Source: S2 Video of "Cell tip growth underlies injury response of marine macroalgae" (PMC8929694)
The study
The authors cut the thalli of many red, brown and green seaweeds collected on the Japanese coast, follow what happens at the cut, and film four species at the level of cells and nuclei.

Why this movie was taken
It is the live-imaging example for Dasya sp., a red alga whose branches carry fine laterals made of multinucleate cells. Thalli were cut into pieces under 2 mm, incubated for 30 min with Hoechst 33342, which labels both DNA and cell wall (in this species the wall more clearly than the nuclei), and injected into a microfluidic device 15 µm high. Spinning-disc confocal, 405 nm laser, 40× lens, 23 °C, single focal plane. Top panel: Hoechst. Bottom panel: apparently transmitted light of the same field (not stated for this movie). The printed clock runs from 0 to 2880 min; 97 frames, so about 30 min apart. Scale bar 20 µm. Any arrows were added by the authors.

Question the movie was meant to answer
How do the cells near a cut, and their nuclei and walls, behave over the two days after severing?

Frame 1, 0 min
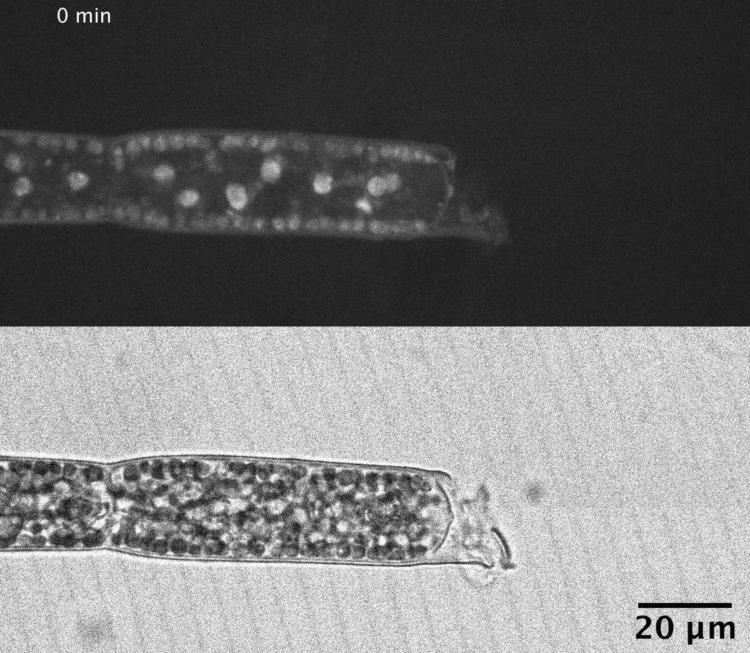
This is a fine lateral of Dasya, a single row of multinucleate cells that share side walls and meet end to end at cross-walls. In red algae of this group, neighbouring cells are joined through a pit connection sealed by a proteinaceous plug, and turgor presses each cell against its walls. Cutting destroys one cell and leaves its neighbour with a free end. The movie asks whether that neighbour merely survives or builds a replacement, and how its walls and many nuclei take part.

At clock 0, already more than half an hour after cutting because of staining, the severed cell is reduced to a ragged wall remnant and debris. The cell behind it looks intact: it is about 75 µm long, packed with plastids, and closed by a thin end wall that bows outward into the emptied space. That bow suggests the cell holds turgor with nothing pushing back, and the wall is probably the original cross-wall rather than a new one. Hoechst shows at least eight rounded nuclei spread along the cell interior, with no obvious crowding at the cut. The smaller spots along the periphery match the plastids, so they are probably plastid DNA or autofluorescence. A constriction marks the junction with the next intact cell. No outgrowth has started.

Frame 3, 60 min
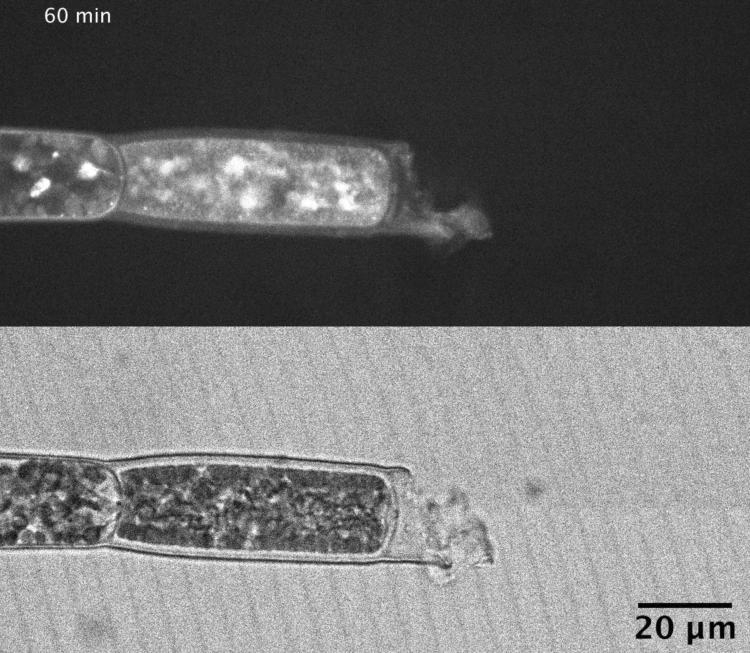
The cell next to the cut has most likely died, within the first 30 minutes, so the cell I took as the survivor is lost and the living edge moves back one cell. Its contents have pulled away from the side and end walls, its plastids have lost their separate outlines, and Hoechst now floods the interior and blurs the nuclei. These changes fit a failed plasma membrane. Simple osmotic plasmolysis is less likely, because the next cell has not shrunk. The wall itself has shortened by about 10 µm, probably elastic recoil as turgor vanished.

The next cell now pushes its cross-wall into the dead one as a smooth dome, so it still holds turgor and its junction is sealed, presumably by the pit plug. By 60 minutes its nuclei stain more strongly and look less round, one with a thin tail. That could be dye uptake, stress or early movement. Delayed cutting damage probably killed its neighbour, though light damage is possible. No outgrowth is visible yet.

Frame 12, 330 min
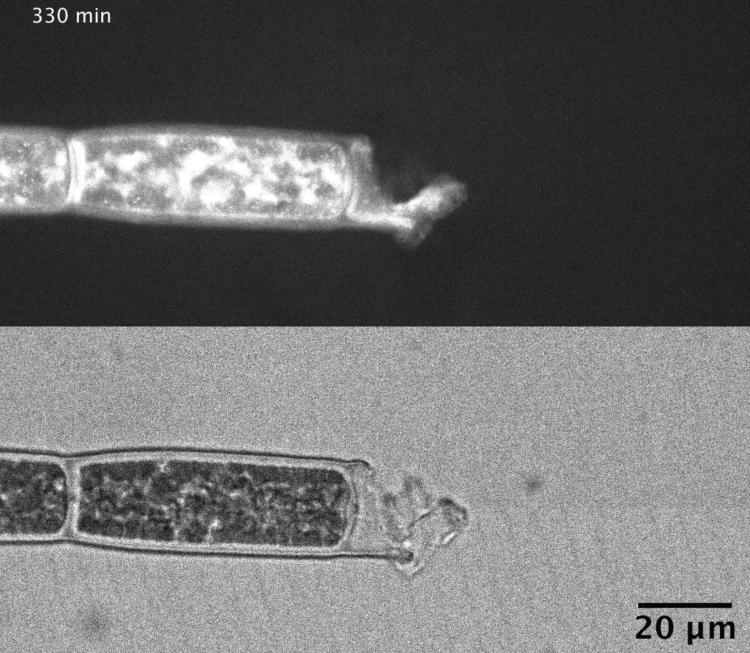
The second cell has now most likely died too, between 90 and 120 minutes, so the death is spreading cell by cell away from the cut. Until 90 minutes it still has a domed cross-wall, a dark interior and distinct bright nuclei. By 120 the dome has flattened, its contents have drawn back from the walls, and a diffuse Hoechst haze fills it. The dead end cell keeps its length but is drawn about 10 µm toward the thallus in the same half hour, which fits elastic shortening of the newly slack wall behind it. I was too confident about this cell at 60 minutes: its bright, distorted nuclei were probably early membrane damage, although it still held turgor.

After 120 minutes both cells hardly change shape. Hoechst keeps rising in the dead contents, the torn stub and especially the cross-wall, probably as dye binds exposed wall material and leaked DNA, and the dead contents approach a plateau by about 240 minutes. A wound deposit at the cross-wall is possible, but neither flanking cell looks able to make one. Pit plugs, shared injury or light could explain the delay between deaths. Any living edge now lies out of view, and no regrowth is visible.

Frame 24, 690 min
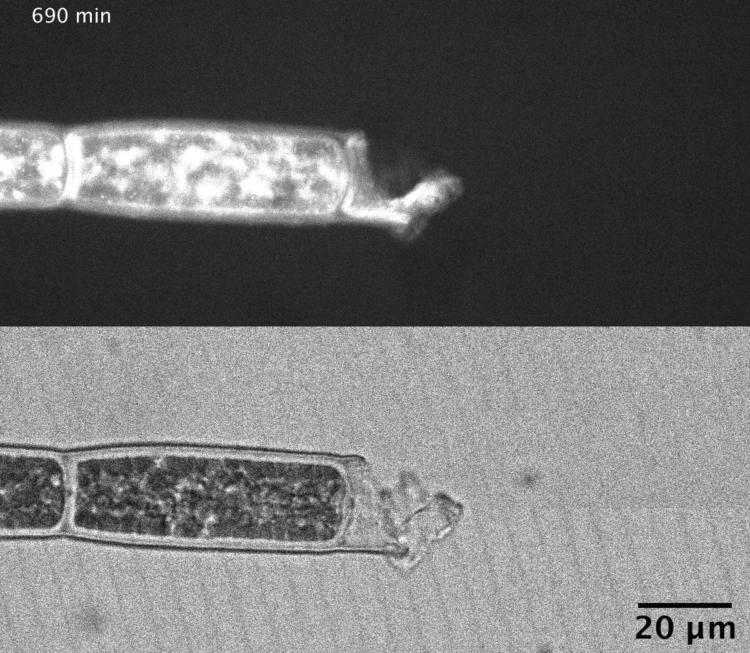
Neither visible cell does anything that looks like repair during these six hours, which supports the view that both are dead. In the end cell, the clumped plastid mass and its bright Hoechst patches keep the same arrangement, and I see no directed nuclear movement in the second cell. The dead contents are also not breaking down visibly, so the wall and condensed protoplast persist as a passive plug.

Hoechst has stopped rising: signal in the dead contents stays level to about 500 minutes and then slips by a few per cent, although the brightest patches are near the top of the display range. Dye binding has probably saturated, with slow bleaching or loss beginning to outweigh it. Across the shared cross-wall two lines of signal blur together without the band widening or brightening overall, and in transmitted light the gap between the two cells' contents does not widen, so nothing here requires new wall deposition.

The one local change comes late. From about 600 minutes the bright patch in the second cell that lies against the cross-wall slowly enlarges. Dead contents may be settling or being pressed from behind, but the cross-wall is not bowed, and any living neighbour is still out of view.

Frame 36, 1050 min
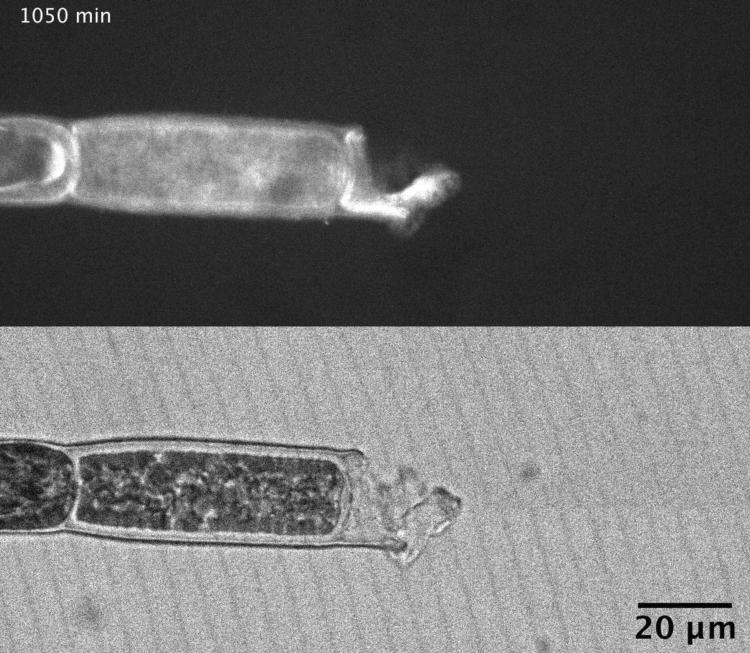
A living cell from behind is most likely regrowing through the dead second cell, using its old wall as a sleeve. Its rounded tip enters view between 810 and 870 minutes and advances about 12 µm toward the cut by 1050, fastest in the last hour. The interior behind the tip is dark in Hoechst, as in the intact cells at the start, and the bright apical crescent is probably new wall, perhaps with compressed debris. A recovering second cell is less likely, since the front arrives from behind.

The advance squeezes the dead contents forward. They brighten against the cross-wall, then fade as the cross-wall bows into the end cell, which suggests that turgor behind the tip is driving it.

The end cell loses its Hoechst patches while the torn stub stays bright, so DNA breakdown or leakage fits better than bleaching alone. Its plastid mass persists, but the dead contents are not the inert plug I described. No nuclei are distinct in the new tip.

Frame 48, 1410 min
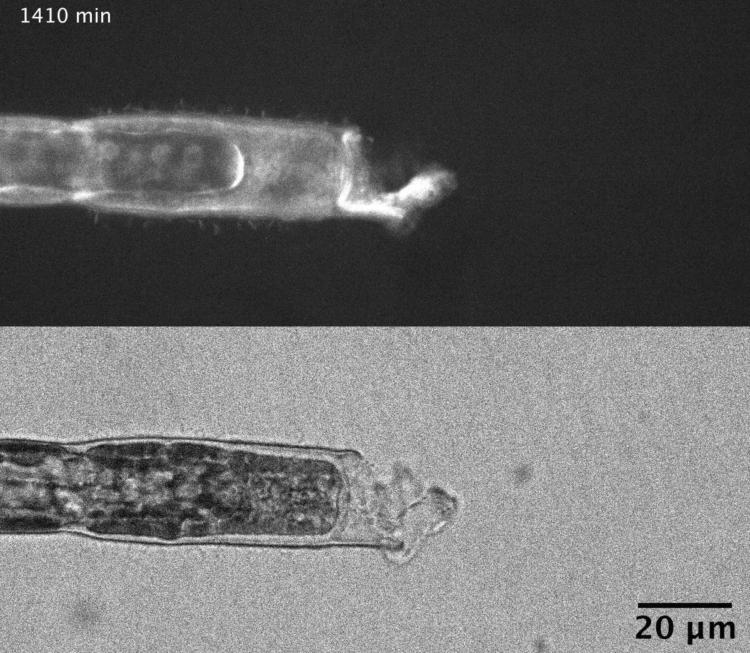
The regrowing cell has broken through, or remodelled past, the cross-wall and now grows inside the dead end cell. Its tip advances about 38 µm in six hours: roughly 4 µm/h as it meets and bows the cross-wall, then about 8 µm/h from 1230 minutes. The cross-wall therefore probably resisted it. A stretched cross-wall is unlikely, because the tip is about 35 µm beyond the junction and bright remnants stay at its sides. Turgor, perhaps with wall-loosening enzymes, could open it.

The thick crescent at the cross-wall thins afterwards, so much of it was probably compressed wall and debris; the thin apical cap that remains fits new wall at the tip.

Rounded nuclei now follow in a row, the leading one about 10 µm behind the tip, so cytoplasm and nuclei advance with growth. Whether they are actively transported or have divided is unclear. Dead plastids are pushed forward and aside, while the end wall holds. Fine rods on the outer wall are probably bacteria.

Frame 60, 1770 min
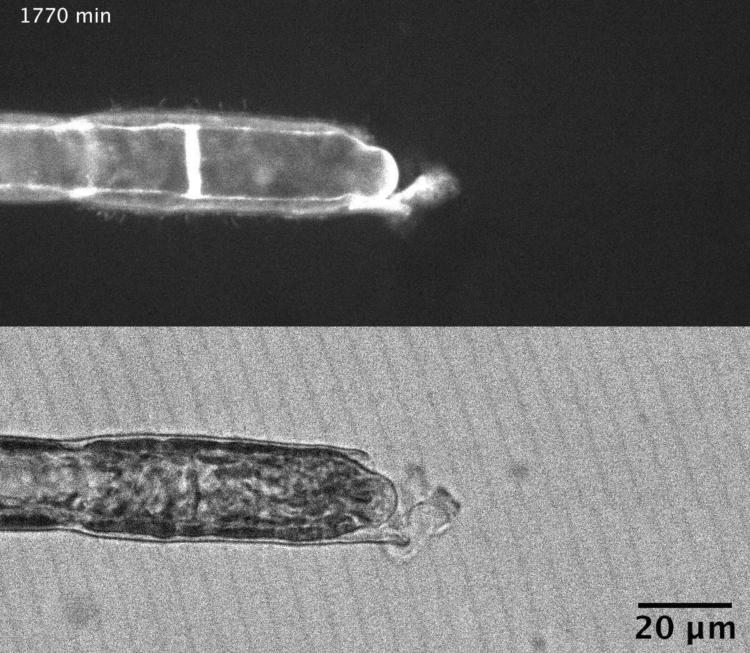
The regrowing cell has filled the dead end cell, probably divided its nuclei, and cut off a new apical cell. Its tip advances at about 7–8 µm/h, compressing the dead contents, then nearly stalls against the end wall from about 1590 to 1710 minutes. By 1770 a narrower dome bulges about 7 µm farther, so turgor has probably torn or stretched that weakened wall.

At 1590 minutes the four nuclei marked by the authors' arrows, round half an hour earlier, have become compact, bright clumps, one plainly a doublet. By 1620 these figures are gone from all but one nucleus in view. Such brief, shared condensation suggests near-synchronous mitosis in shared cytoplasm; this partly settles the question I left open. Wall spots appear at the sides at 1590, and by 1620 a faint line joins them, weakest in the middle; it could be the out-of-focus rim of an incomplete ring. This fits centripetal ingrowth, known from other red algae, where new septa commonly leave a central pore that is later plugged (PMC5349422); none is resolvable here. The septum is thick across its width by 1680 and leaves nuclei on both sides. The roughly 44 µm apical cell keeps growing, lined by bright, probably new wall, so the filament is being rebuilt, not merely sealed.

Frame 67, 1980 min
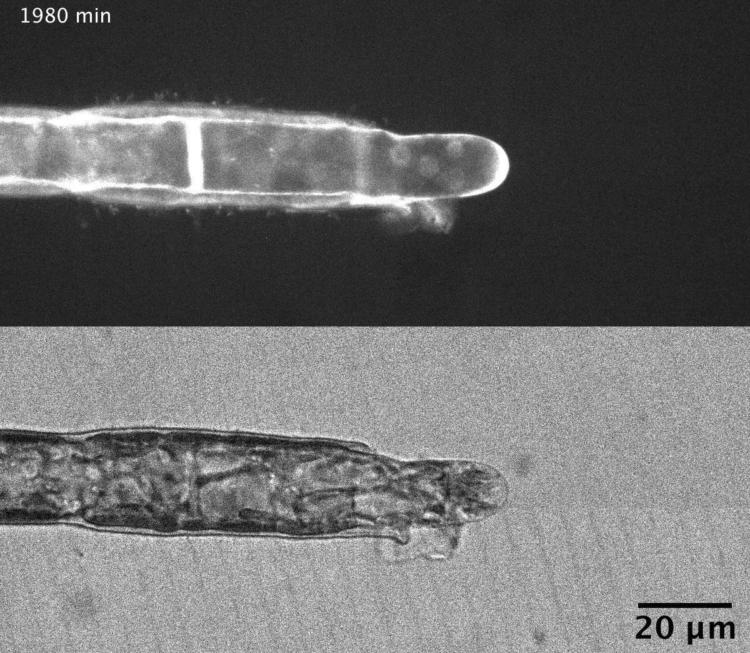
The new apical cell has broken out of the dead end wall and become a freely growing tip, which confirms that it is rebuilding the filament. Its apex moves about 24 µm in 3.5 h: roughly 5 µm/h until 1830 minutes, while squeezing out beside the torn stub, then 7–8 µm/h as it pushes the stub aside. The septum behind stays in place, so extension is concentrated toward the tip. The bright cap travels with the apex, as expected if fresh wall is deposited where turgor stretches it.

Nuclei follow into the exposed part: by 1920 minutes several are rounded and ring-like, in keeping with interphase and DNA excluded from a nucleolus. The leading ones stay about 11–13 µm behind the apex, so they are carried or transported forward as it grows. A faint, stationary transverse band at the breach is probably the torn end wall's collar; an early septum is less likely. Between elongated plastids, pale spaces open up, so vacuole expansion may supply much of the new volume.

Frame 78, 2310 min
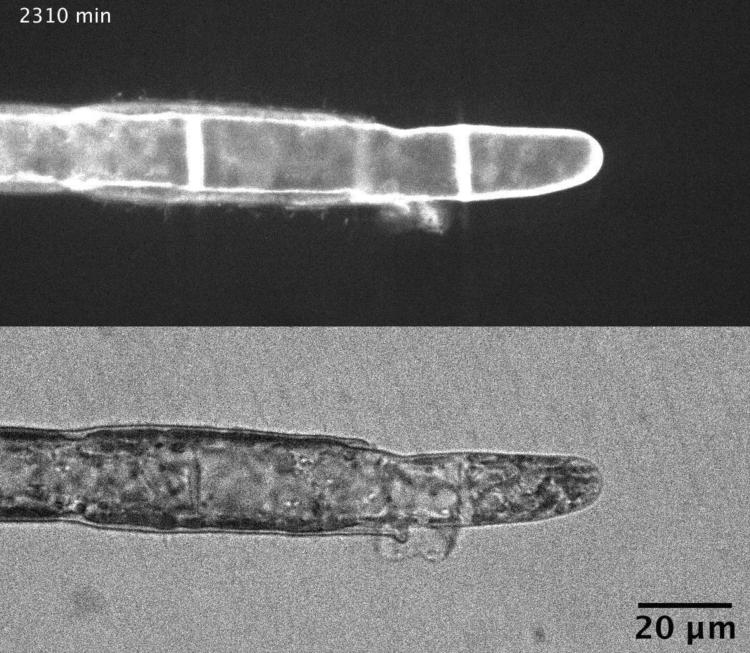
The tip cell divides again, nuclei and wall together, so the repair has become serial filament growth: extend, then septate. The apex gains about 20 µm, at roughly 5–6 µm/h until 2190 minutes, then slows to about 1 µm/h. At 2220 several nuclei that were round at 2190 have condensed: three near the tip are compact bright bars, a dimmer one marked by the authors lies at the future septum, and a further compact one lies behind the breach. By 2250 the bars are gone. This supports a second near-synchronous mitosis.

The septum starts in that same frame, as a faint line thickest where it meets the sides. It is a clear wall by 2250 and a heavy plate by 2280, again fitting centripetal ingrowth, roughly 10.5 h after the first septum. It leaves an apical cell of about 30 µm and a subapical cell of about 57 µm, with condensed nuclei having lain on both sides of the division plane. Nothing visible blocks the tip now, so the stall I blamed on the old end wall was probably partly a division-linked pause. The side walls brighten as growth slows, perhaps because deposition outpaces stretching. The breach band stays faint and fixed beside this true septum, supporting a torn collar. Plastids are packed more densely in the new apical cell than just behind the septum, consistent with a cytoplasm-rich tip.

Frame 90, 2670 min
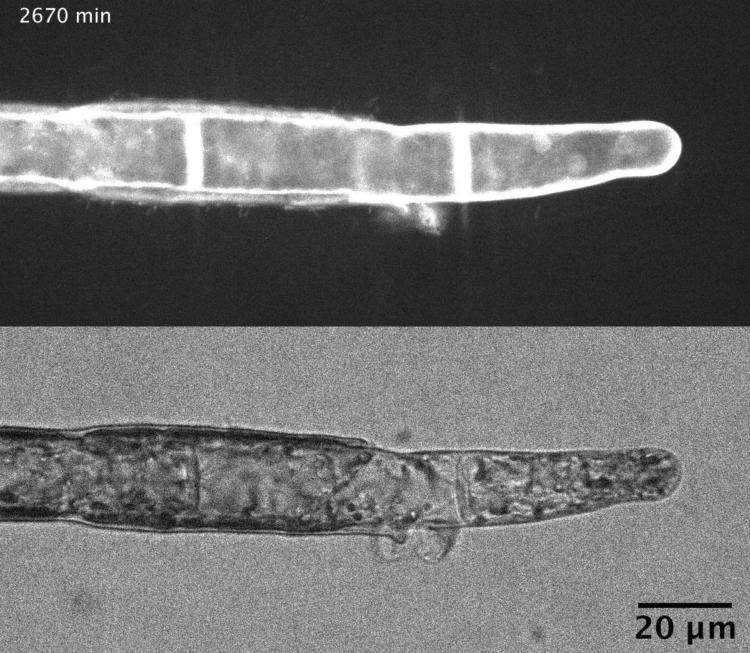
The apical cell resumes growth once its septum is built, then slows again, this time with no new septum visible. The apex advances at about 3.5–4 µm/h until 2490 minutes and falls to about 1 µm/h by 2670, lengthening the cell from 30 to about 47 µm. The quick restart supports a division-linked pause, but growth stays below its earlier 5–8 µm/h. Renewed preparation for division, or strain from confinement or light, could explain the slowing.

Both septa stay in place and the subapical cell remains about 57 µm long, so extension is confined to the apical cell. Its growing zone has narrowed: from 2550 a blunt tip follows a shoulder, perhaps because wall yielding became more restricted or shifted direction.

From 2550 rounded nuclei are clearer, and the leading one closes from about 14 to 11 µm behind the slowing apex. If it is one nucleus, active transport becomes likelier than passive carriage. A bright bump on the side wall drifts forward, so it is probably an appressed nucleus rather than a septum initial.

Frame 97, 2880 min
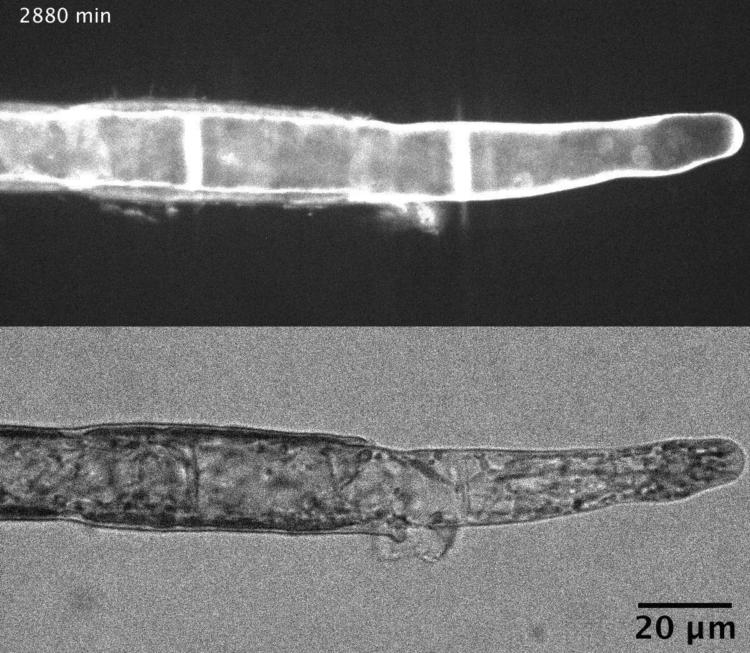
The apical cell resumes fast tip growth without dividing, so renewed division preparation is a poor explanation for the slowing I saw near 2670 minutes. Its apex still creeps until 2700, then advances at about 3–5 µm/h, lengthening the cell from 47 to 60 µm. No septum has formed about 11 h after the last one began, and the nuclei stay rounded rather than condensing. The cell is well short of the roughly 87 µm it reached before that division, so length may matter more than elapsed time.

Growth leaves a Hoechst-dim zone whose rear edge stays near the old dome, probably young, thin wall, so extension is confined to the tip.

Three nuclei advance about 11–14 µm, and the foremost two end up ahead of the stationary shoulder; a fourth, nearest the septum, moves only about 6 µm. Stretching side walls therefore cannot carry them; transport or cytoplasmic flow probably does. Plastids crowd the tip as pale, probably vacuolar spaces widen near the septum.

The movie ends with a living neighbour having replaced the dead cells by growth and septation.

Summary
The Dasya filament is a row of turgid, multinucleate cells, and it replaces dead cells from a living neighbour. At 0 min the cells behind the cut look intact. The end cell most likely dies within 30 min and the next between 90 and 120 min, as their contents shrink from the walls and Hoechst floods them. Neither repairs itself through 690 min.

Between 810 and 870 min, a domed tip enters from behind, inside the dead second cell's wall. Probably driven by turgor, it passes the old cross-wall and fills the end cell by about 1590 min, with nuclei following. At 1590 min several nuclei condense together, probably in near-synchronous mitosis, and a septum begins at the side walls; it spans the cell faintly by 1620 and is thick by 1680.

The new apical cell emerges through the old end wall and extends at up to 7–8 µm/h. At 2220 min several nuclei condense again as a second septum starts. By 2880 min its daughter apical cell is about 60 µm long. Extension is confined to the tip, while the septa and subapical cell stay fixed.

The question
The movie answers clearly for the walls and partly for the cells and nuclei. The visible cells near the cut die (0–120 min), and a cell behind them regrows through their walls (870–1770 min), then extends freely (1800–2880 min). New wall probably lines the tip. Septa form at 1590–1680 and 2220–2280 min, apparently from the sides inward. Nuclei advance with the tip (1410, 2880 min) and several condense together, as in mitosis, at 1590 and 2220 min, each time as septation begins. A single focal plane, 30 min sampling and bright wall signal prevent tracking daughters or counting. Cell death is inferred without a viability dye, the start of regrowth is out of view, and one filament cannot show how typical this is.

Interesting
1. Death reaches the second cell an hour or more after the first. Injury may spread through failing pit plugs, though cutting strain or light could kill both. Delayed loss is likely; its cause is uncertain. Test with a membrane-impermeant dye, lower light doses and electron microscopy of plugs.

2. Twice, about 10.5 h apart, mitosis and septation begin within the same half hour while growth pauses, the second time when the apical cell had reached roughly 87 µm. Nuclear division, septation and growth may share one control, perhaps through length. The coupling is moderately supported, although the old end wall may have added to the first pause; a length threshold is speculative, as the tip also slowed once without dividing. Test by measuring many filaments and blocking mitosis or slowing extension.

3. Leading nuclei often lie about 11–14 µm behind the apex, and some later pass a stationary shoulder of side wall. Transport or cytoplasmic flow could hold them near the growth zone. I am fairly sure wall stretching does not carry them, but unsure of the motor. Test with faster volumetric imaging and actin or microtubule inhibitors.

